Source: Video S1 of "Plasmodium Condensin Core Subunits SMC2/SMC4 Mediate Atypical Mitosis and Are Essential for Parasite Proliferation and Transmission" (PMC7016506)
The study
The authors examine where SMC2 and SMC4 are found, what they bind and what they do in the rodent malaria parasite Plasmodium berghei, in blood stages, male gamete formation and mosquito stages. In the SMC4PTD line, smc4 is placed under the ama1 promoter, which is highly active in asexual blood stages but not during sexual differentiation, to lower its expression in sexual stages.

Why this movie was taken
It is part of the phenotypic comparison of the knockdown line with WT. Ookinetes form from zygotes after fertilisation; here they were filmed in a motility assay. One panel, grey transmitted-light images (they look like differential interference contrast), with no fluorescent marker shown. No labels, clock or scale bar are visible in the frames supplied; frame interval, duration and scale are not stated in the text available.

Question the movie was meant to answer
Do ookinetes of this line move, and if so, how?

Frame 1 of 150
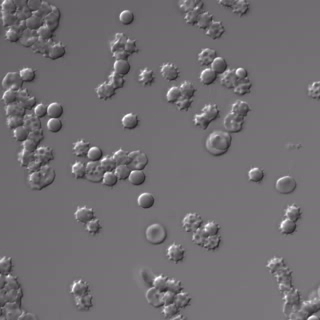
The ookinete is the malaria parasite's motile zygote stage. After fertilisation the round zygote replicates its DNA, goes through meiosis and grows into a banana-shaped cell that must cross the mosquito midgut wall. From other work, it moves without cilia or shape-changing crawling: myosin A, anchored in the inner membrane complex under the plasma membrane, drives short actin filaments rearward, and adhesins such as CTRP, secreted at the apical end, pass that force to the surroundings. Helical subpellicular microtubules probably help give the path its corkscrew form. The assay asks whether parasites with smc4 turned down in sexual stages still build and run this motor. Condensin acts on chromosomes, so any motility defect would more likely follow from faulty development than from a direct role in gliding.

Most cells here are mouse red cells carried over from the culture. Many have crenated into spiky echinocytes, others have rounded into smooth spheres, and a few remain discs, which suggests membrane and osmotic stress outside the animal. Many stick together in clumps. One slender, blurred body lies against a clump near the lower edge; its elongated shape makes it the best ookinete candidate, probably sitting above or below the focal plane. A single frame cannot show whether it is gliding.

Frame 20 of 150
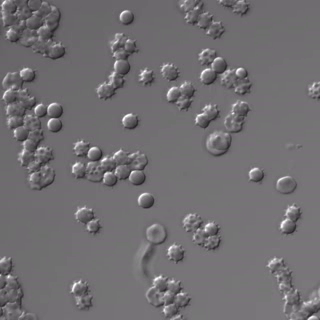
The ookinete is gliding, which answers the first part of the assay's question: this parasite has a working motor. It slides out from the red cell clump front first, at a fairly steady pace, and its leading end now reaches the disc-shaped red cell ahead. The short body noted earlier was therefore only the exposed front of a longer cell; the parasite emerged rather than grew. Neighbouring red cells hold their positions, so flow or drift cannot explain the advance. The ookinete first heads away to one side of the clump, then bends back toward the disc. This arc fits one turn of a corkscrew path, though a single bend, seen out of focus, does not prove it.

Meanwhile the red cells keep changing shape: one spiky cell in a central pair rounds up smooth, and a disc at the end of a clump becomes crenated, probably from continuing membrane stress rather than anything the parasite does.

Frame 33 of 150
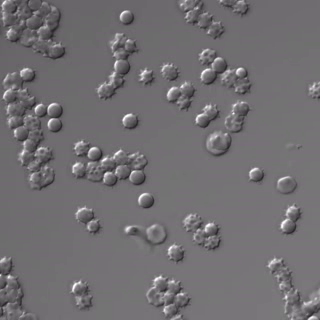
The ookinete keeps gliding and now swings its front sharply away from the disc-shaped red cell. The leading end emerges beside the disc and pushes outward, while the rear is drawn up toward the same bend and follows the front around it. The body flexes through the turn, as expected if the motor pulls along the whole surface of a pliable, microtubule-supported cell.

The front sharpens into focus while the rear stays blurred, so the parasite is also moving in depth. Together with its earlier swing in the opposite direction, this strengthens the case for a corkscrew path: a helix seen from the side looks like alternating bends. Deflection by the disc remains possible, but the disc barely shifts, so the ookinete probably slips past it at another level rather than shoving it. The dark spot inside the front may be haemozoin pigment inherited from the blood stage, though this contrast cannot identify it.

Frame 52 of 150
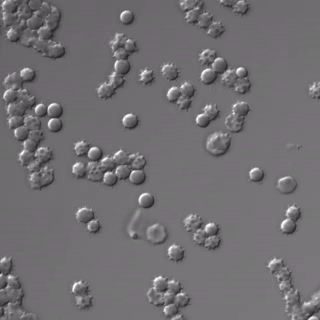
The ookinete completes another turn of its path. Its front first stalls beside the disc, seen nearly end-on as a sharp rounded knob, while the rear straightens in behind it. The front then blurs, swings toward the lone spherical red cell, and the rest of the body follows through the bend, leaving the disc. During the stall the front advances at roughly a fifth of its speed just before and after. The stall is probably travel in depth rather than a motor pause, because the body is tilted through the focal plane and the front has left focus when visible advance resumes. A swing one way followed by a swing back, with the body threading through the focal plane, is what a corkscrew glide should look like from the side. This strengthens that reading, though handedness cannot be judged.

The disc has stayed put as the parasite cleared it, so the ookinete probably passed at another level.

A dark spot stays almost in place at the bend, first inside the front and finally at the trailing end, while the body slides through. It is probably whichever pigment granules are crossing the focal plane there, rather than one fixed structure.

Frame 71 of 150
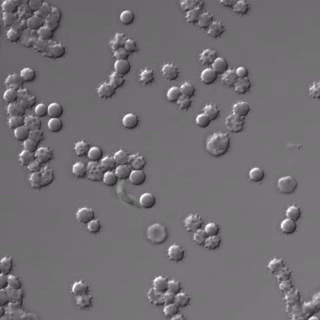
The ookinete makes another reversal of its glide. It reaches the lone spherical red cell, swings its front away toward the large clump, and draws its rear through the same bend. Much of the body then lies in one sharp plane before the front blurs at the clump's edge and curves back the other way. Visible advance slows there as the front loses focus, repeating the slowing beside the disc and suggesting that the parasite again turned into depth.

Regularly alternating bends tied to focus changes strengthen the corkscrew reading. Here, though, the parasite and the sphere were sharp together at the turn, and the sphere was pushed aside by about a fifth of its diameter before settling most of the way back. The two therefore probably touched, and contact could have helped deflect the front.

Several dark granules now show within the focused body, at different positions as it passes. They are probably haemozoin inherited from the blood stage.

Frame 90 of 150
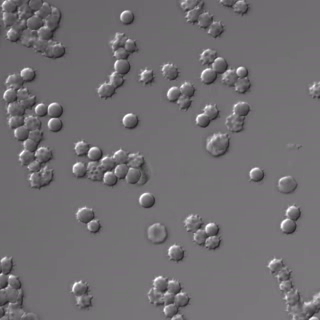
The ookinete keeps gliding and crosses the end of the large clump. Its rear pulls away from the lone sphere and follows the front inward. The front then appears as a small knob on the far side of the clump's end cell, lengthens, and bends along the clump's edge as a blurred crescent. This bend is again opposite to the previous one, and the focus loss again suggests travel in depth, so the corkscrew reading holds, although the cell's curved side may also guide the turn.

The end cell darkens and looks flattened as the parasite crosses it, and afterwards sits slightly closer to its neighbours. The parasite is therefore probably squeezing over or beneath it, and its motor can press on an obstacle, unlike the disc it cleared earlier. Nothing indicates entry: ookinetes are known to traverse midgut cells, but they lack the rhoptries that merozoites use to invade red cells. Granules reappear in the emerging part, consistent with pigment carried inside the parasite.

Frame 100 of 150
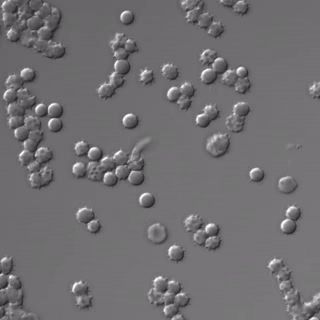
The ookinete keeps gliding: it rounds the end of the clump, crosses the crenated red cell there and heads back into open medium. Its front first shows as a knob at the crenated cell's outer margin while the rear still lies beside the smooth neighbour; the front then lengthens outward as the rear clears that neighbour. Having curved inward along the clump, the front now bends outward and loses focus at its tip while the body behind stays sharper. Another reversed bend with a change in depth again supports a corkscrew path, and this one points away from the clump, so simply following the cells' curved edge cannot explain it.

The crenated cell distorts and is nudged toward its neighbours as the parasite crosses, probably under propulsive force. The smooth end cell, by contrast, shifts back outward and regains nearly its earlier outline once the parasite leaves, rounded except for a flat face against the crenated cell. This is expected of a flexible red cell that was pressed rather than entered.

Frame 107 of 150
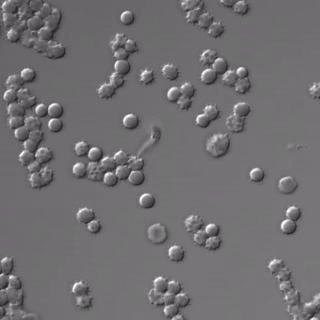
The ookinete has almost slipped free of the clump, with only its tail tip still at the crenated cell's margin, and is starting another reversed turn in open medium. Its front had been veering outward; the body straightens behind it, and the front then hooks back the other way, toward the lone sphere ahead. No red cell touches the front at this bend, so deflection by a neighbour cannot explain it. This supports a turn set by the parasite's own motor and cell architecture, as in a corkscrew glide.

The front goes from pale blur, through sharp focus, to a darker blur, so it probably crosses the focal plane from one side to the other. Its visible advance slows late in the turn while the rear keeps drawing away, repeating the earlier slowing. Dark granules, probably haemozoin, show in the bend, though contrast there may exaggerate them.

The crenated cell is only beginning to recover its spiky outline as the rear draws off it, which fits pressing rather than entry.

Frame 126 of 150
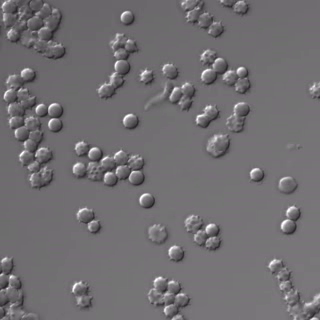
The ookinete keeps gliding through open medium, completing one swing and its reversal before starting a third bend. The front curves toward the lone sphere and slows briefly beside it while the rear catches up. Both ends are then sharp while the middle is a dark blur, so the body probably arches through the focal plane and back, as a body lying along a helical path would. It still shows about its full length, which argues against a steep tilt. The front then swings away and the parasite visibly advances again, straightening as it reaches a trio of red cells. The sphere never shifts, which argues against deflection by a firm push. This repeated cycle further supports corkscrew gliding.

At the trio, the front bends again, opposite to the last turn, and the smooth cell beside it flattens into an oval and is nudged toward its partners. The motor is probably pressing on it, and contact may sharpen this bend; nothing shows entry.

The disc passed much earlier now turns spiky with the parasite far away, supporting membrane stress rather than contact as the cause.

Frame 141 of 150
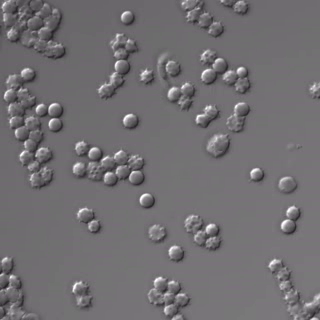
The ookinete keeps gliding: it clears the trio of red cells, then makes another reversed turn around a single crenated cell. Its front first blurs and gains little ground at that cell's near edge while the rear is drawn up through the previous bend. The body then comes into focus, with granules visible inside, and the front advances along the cell's flank before blurring again and hooking over its far side. Slowing, refocusing and reversal again fit a corkscrew glide, although here the cell's curved edge may guide the turn.

The crenated cell is pushed aside by about a third of its diameter and its outline smooths on the parasite's side, probably under propulsive force. This is the largest displacement of any red cell the parasite meets so far. The trio's flattened smooth cell returns to its place and rounds up as the body leaves, consistent with elastic pressing without entry.

Sustained gliding this late shows a durable motor in this one parasite. It does not show whether speed or the proportion of motile ookinetes matches wild type.

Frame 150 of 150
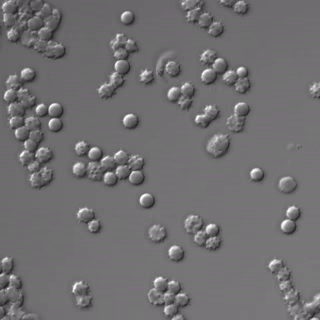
The ookinete carries its turn around the crenated red cell further as the movie ends. Its front arches over the cell's far side as a faint, defocused crescent, while the rear leaves the trio and is drawn up along the near flank. The front gains little ground in the image plane in the last few frames, so part of its travel is probably in depth, as at earlier turns. Dark granules, probably haemozoin, sharpen near the trailing end as that part of the body nears focus.

The crenated cell regains spikes on the parasite's side but stays displaced by about a quarter of its diameter, with the body still curved around it. The pressure has probably eased, but the cell could still be guiding this last turn.

This one ookinete therefore keeps moving, and its bends have alternated throughout, with one full side-to-side cycle about every 26 frames and roughly one body length of advance per cycle. So regular a rhythm, kept up with and without red cells at the front, makes corkscrew gliding the best explanation. If this is the SMC4PTD line, lowered smc4 did not prevent this parasite from building a working motor; subtler defects would need measured speeds and many cells alongside wild type.

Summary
The ookinete glides without cilia or crawling. From other work, myosin A beneath the plasma membrane drives actin rearward, and secreted adhesins pass the force to the surroundings. Here one ookinete emerges front first from a red cell clump (frames 1–20), swings beside a disc-shaped red cell and leaves it (20–52), and reverses its bend near a lone sphere (52–71). It squeezes past the end of the large clump (71–100), re-enters open medium (100–107), passes a trio of red cells (about 126) and is curling around a single crenated cell at the end (141–150). The rear follows the front through each bend, and focus changes along the body show travel in depth, probably along a corkscrew path. The bends alternate in direction every time, with a full cycle every 20–32 frames (mean about 26) and roughly one body length of advance per cycle. Red cells pressed by the parasite yield and mostly recover, though the last one stays displaced; there is no sign of entry. Distant red cells also crenate or round up, probably from membrane stress in culture. The frames carry no clock, so speed is unknown.

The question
Partly answered. This ookinete moves by active gliding: it crosses much of the field while red cells it does not touch stay nearly still (frames 1, 52, 90, 126, 150). Sustained alternation with focus changes makes corkscrew gliding likely, and the turn in open medium at frame 107 is the best evidence that contact need not cause the bends. In other work, wild-type ookinetes in gel follow left-handed helices with a pitch of about 13 µm (PMC4286792). Taking a mouse red cell disc as about 6 µm wide, the advance per cycle here is roughly 12 µm, which agrees, but that scale is only an estimate. One focal plane cannot prove a helix or show its handedness.

If this is SMC4PTD, lowered smc4 did not abolish motility in this cell. The paper's text says ookinete conversion in the knockdown lines fell to 10–15% compared with wild type, so a movie of a formed ookinete speaks only for the few that develop. The paper's companion movie shows several gliding ookinetes, but its genotype is not given here. One parasite of inferred genotype cannot show whether speed or the motile fraction matches wild type.

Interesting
1. Visible advance nearly stops at several bends, when the front is seen end-on or leaves focus (frames 33–43, 66–71, 79–84, 145–150). This is probably travel in depth, but adhesion could instead build and release in cycles. Fairly sure of the pattern, unsure of the cause. Fast three-dimensional tracking would separate true speed from projected speed.

2. Red cells flatten or shift under the parasite: the lone sphere by about a fifth of its diameter (frames 54–60) and the last crenated cell by about a third (130–136). The sphere, the clump's end cell and the trio's smooth cell return nearly to place; the crenated cell does not by the end. The ookinete probably exerts enough force to squeeze through gaps, which could help it cross the midgut wall. Sure of the deformation; the force is unmeasured. Optical tweezers or traction measurements in soft gel could measure it.

3. The ookinete's overall course persists despite repeated bends, taking it from the lower clump to the upper crenated cell. A helix could average out turns and aid dispersal, or the course could follow a cue. Unsure, from one track. Tracking many ookinetes with and without imposed gradients would test this.

